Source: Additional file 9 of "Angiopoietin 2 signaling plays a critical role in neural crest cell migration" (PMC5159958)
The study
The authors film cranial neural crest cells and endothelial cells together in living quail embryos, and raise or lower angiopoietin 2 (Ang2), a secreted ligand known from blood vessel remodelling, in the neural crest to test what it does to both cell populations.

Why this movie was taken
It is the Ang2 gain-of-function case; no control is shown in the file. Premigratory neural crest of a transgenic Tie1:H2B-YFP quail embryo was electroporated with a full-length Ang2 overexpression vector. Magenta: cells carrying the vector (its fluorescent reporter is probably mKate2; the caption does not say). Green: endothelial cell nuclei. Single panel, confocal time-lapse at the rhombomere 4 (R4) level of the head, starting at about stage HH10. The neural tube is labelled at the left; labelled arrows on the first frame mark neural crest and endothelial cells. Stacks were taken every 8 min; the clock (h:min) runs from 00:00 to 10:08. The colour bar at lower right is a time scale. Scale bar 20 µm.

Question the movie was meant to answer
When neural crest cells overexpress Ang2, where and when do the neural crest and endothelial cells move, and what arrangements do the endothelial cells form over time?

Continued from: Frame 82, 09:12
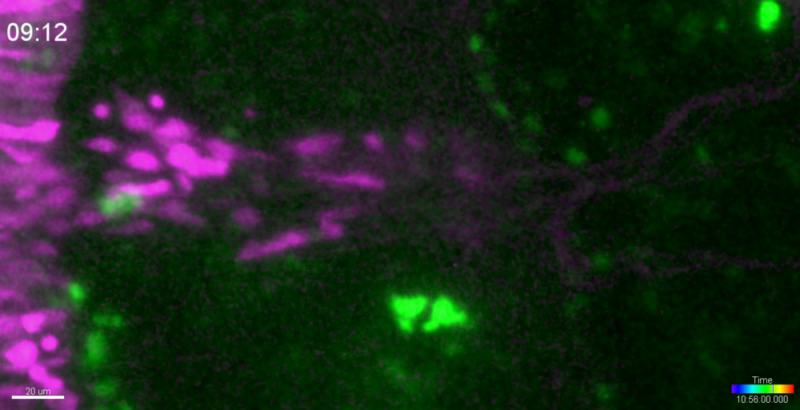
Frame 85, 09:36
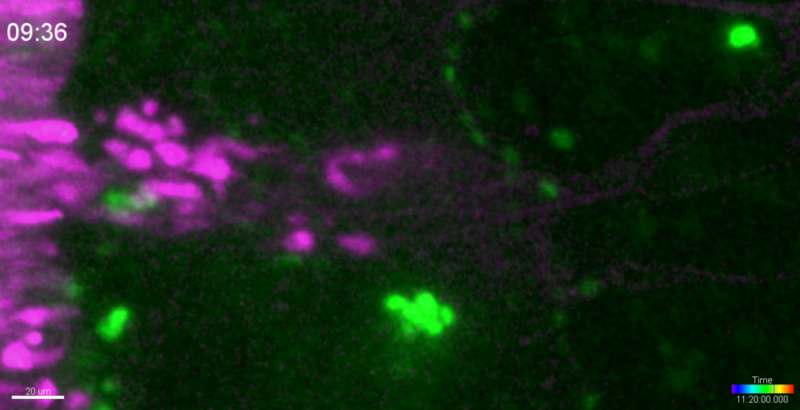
The lateral endothelial cells condense further: their two groups close the gap between them by 09:28 and become one tight, lobed clump with no sprout. The surrounding tissue still drifts inward, about 7 µm at the strands and 10 µm at the bright far nucleus but only about 3 µm at the clump, so the tissue is probably compacting or changing shape, which again gives no evidence of Ang2 attraction.

Beside the tube, two diffuse endothelial nuclei give way to one compact, bright body by 09:28, which then elongates with two lobes. Chromatin condensation before division would fit, but so would merging or a focus change.

Crest migration stays uneven. With the faster emigrant no longer visible, the slower, caudal group continues outward: its trailing cell and the cell ahead of it each move about 7–10 µm, against the drift, and the trailing one rounds up. The recent follower stops and bends into a hook with an upper neighbour, probably through contact. In the rear cluster, the large lobed body resolves into two, most simply two cells separating. Two wall-spanning cells push to the tube's edge, so delamination probably continues.

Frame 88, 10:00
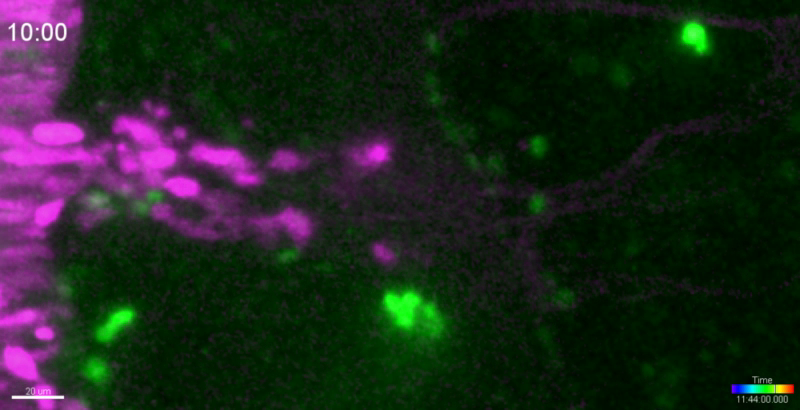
The crest stream fills in from behind as the crowded rear cluster sheds cells outward. By 09:52 its outer edge stretches into a chain with a thin process, and by 10:00 a separate body sits at that process's tip, about 25 µm beyond the old edge, fitting process-first migration. Dimmer crest cells below form a strand reaching the trailing cell of the caudal group, which hardly advances; the cell ahead gains about 12 µm. The hooked follower shortens to a compact body at its outward end. In the tube wall, two spanning cells draw their bulk to the edge, so delamination is still under way.

Perineural endothelial nuclei within the crest exit path spread into about three, still intermingled with it. Below, the two-lobed body pulls into a dumbbell by 09:52, then closes again, so division remains unproven. The lateral clump briefly opens a gap but sends out no sprout, moving inward about 4 µm, close to the roughly 6 µm drift of the strands. The bright far nucleus moves about 19 µm inward, well beyond that drift, so it is probably migrating.

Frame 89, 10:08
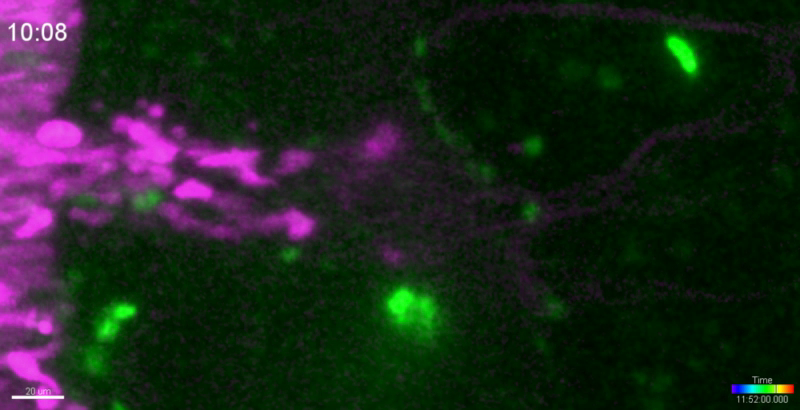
The movie ends with both populations still rearranging. At the crest front, the dim outermost cells gain only 3–4 µm and fade, probably by leaving the imaged depth, while followers behind stretch into a nearly continuous chain. In the tube wall, one spanning cell rounds up and another's bulk slips back about 5 µm, so delamination there is not completed.

Farthest out, the bright endothelial nucleus changes from a lobed body into a smooth rod about 16 µm long, shifting about 8 µm. Part of this is the inward tissue drift (2–5 µm in neighbours). The dense rod could be mitotic chromatin seen edge-on, but no separation follows, so elongation or rotation is equally possible. The lateral clump stays put without sprouting and narrows to about 19 µm, and the perineural two-lobed body separates slightly again.

Overall, crest exits and migrates under Ang2 overexpression, while endothelial chains and loops form but do not persist. In the study's unmanipulated movies, a similar lateral cluster beside the otic vesicle lengthens into a sprout reaching close to the tube; here that is not seen, but those movies start later in development, so delay and an Ang2 effect cannot be separated.

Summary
Cranial neural crest cells delaminate from the hindbrain and migrate laterally, while Tie1-positive endothelial cells move and assemble in the same mesenchyme. Ang2 from the crest could reach endothelial Tie2 and loosen or remodel vessels, depending on context.

At 00:00 vector-carrying cells were still in the tube, and endothelial cells were scattered, two already near it. Crest exit was clear by 01:12–02:08. The leader paused, then extended processes and moved its body, especially at 04:56–06:16. Two endothelial cells passed inward beyond the first crest cells by 04:32, and two separate crest emigrants left caudal to the main group, one much faster than the other. Crest exit continued, and by 10:08 followers formed a nearly continuous chain, although the outermost cells faded from view.

Lateral endothelial cells lined up from 04:32–04:56. Their innermost nucleus reached about 10 µm inward by 06:40, and by 07:04 they formed the chain the authors label an early sprout. It retreated as they briefly ringed a space at 08:08, reconnected at 08:40, withdrew by 08:56, and condensed into a clump by 09:28. Perineural cells formed changing loops from 06:32, then a loose row by 09:12.

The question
Partly answered. Ang2-overexpressing crest begins leaving the R4 tube at about an hour and moves laterally in an uneven stream, starting in a small group and later chain-like (05:36, 07:36, 08:40, 10:08). Endothelial cells move in mixed directions: some travel inward past crest (04:32), and some gather beside the tube. Laterally they form a row, a short sprout, a brief ring and a compact clump (07:04–10:08), with no sustained extension or lasting network in view. The sprout appears before crest has passed the dorsal aorta. In the study's unmanipulated r4 movie, crest already lies beyond the endothelial cluster when it sprouts, and that sprout lengthens from about 45 to 100 µm in two hours. An early but unstable sprout would fit excess Ang2, but stages and labels differ and one embryo is shown, so the movie alone does not prove that Ang2 drew cells, weakened the sprout or altered crest migration. Nuclear labelling cannot show junctions or lumens.

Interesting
1. Small, round crest fragments appear around the rear cluster from about 08:00 and persist. They could be blebs or dying cells, from Ang2, electroporation or imaging stress. No such scatter is obvious in the stream of the study's Ang2-knockdown movie, though its exposure differs. Confidence is moderate for fragments, low for cause. Test: live caspase reporter, with empty-vector and unimaged embryos.

2. Lateral tissue slides toward the tube at about 2 µm per 8 min from about 06:40, while some crest cells advance against it and the sprout's inner end retreats against it. The mesenchyme may be compacting or the head changing shape, so raw tracks would overstate endothelial homing and understate crest migration. The view also turns abruptly between 02:40 and 02:48, so positions cannot be compared across that step. Confidence is high for the shift, low for cause. Test: label all nuclei, subtract local tissue motion and compare controls.

3. By 10:08, several dim endothelial nuclei follow a curved boundary, in line with the faint lateral strands. This could be a vessel following an epithelial border, perhaps of a branchial arch, rather than a crest-guided one. Confidence is low. Test: membrane endothelial reporter, vascular dye and laminin staining.

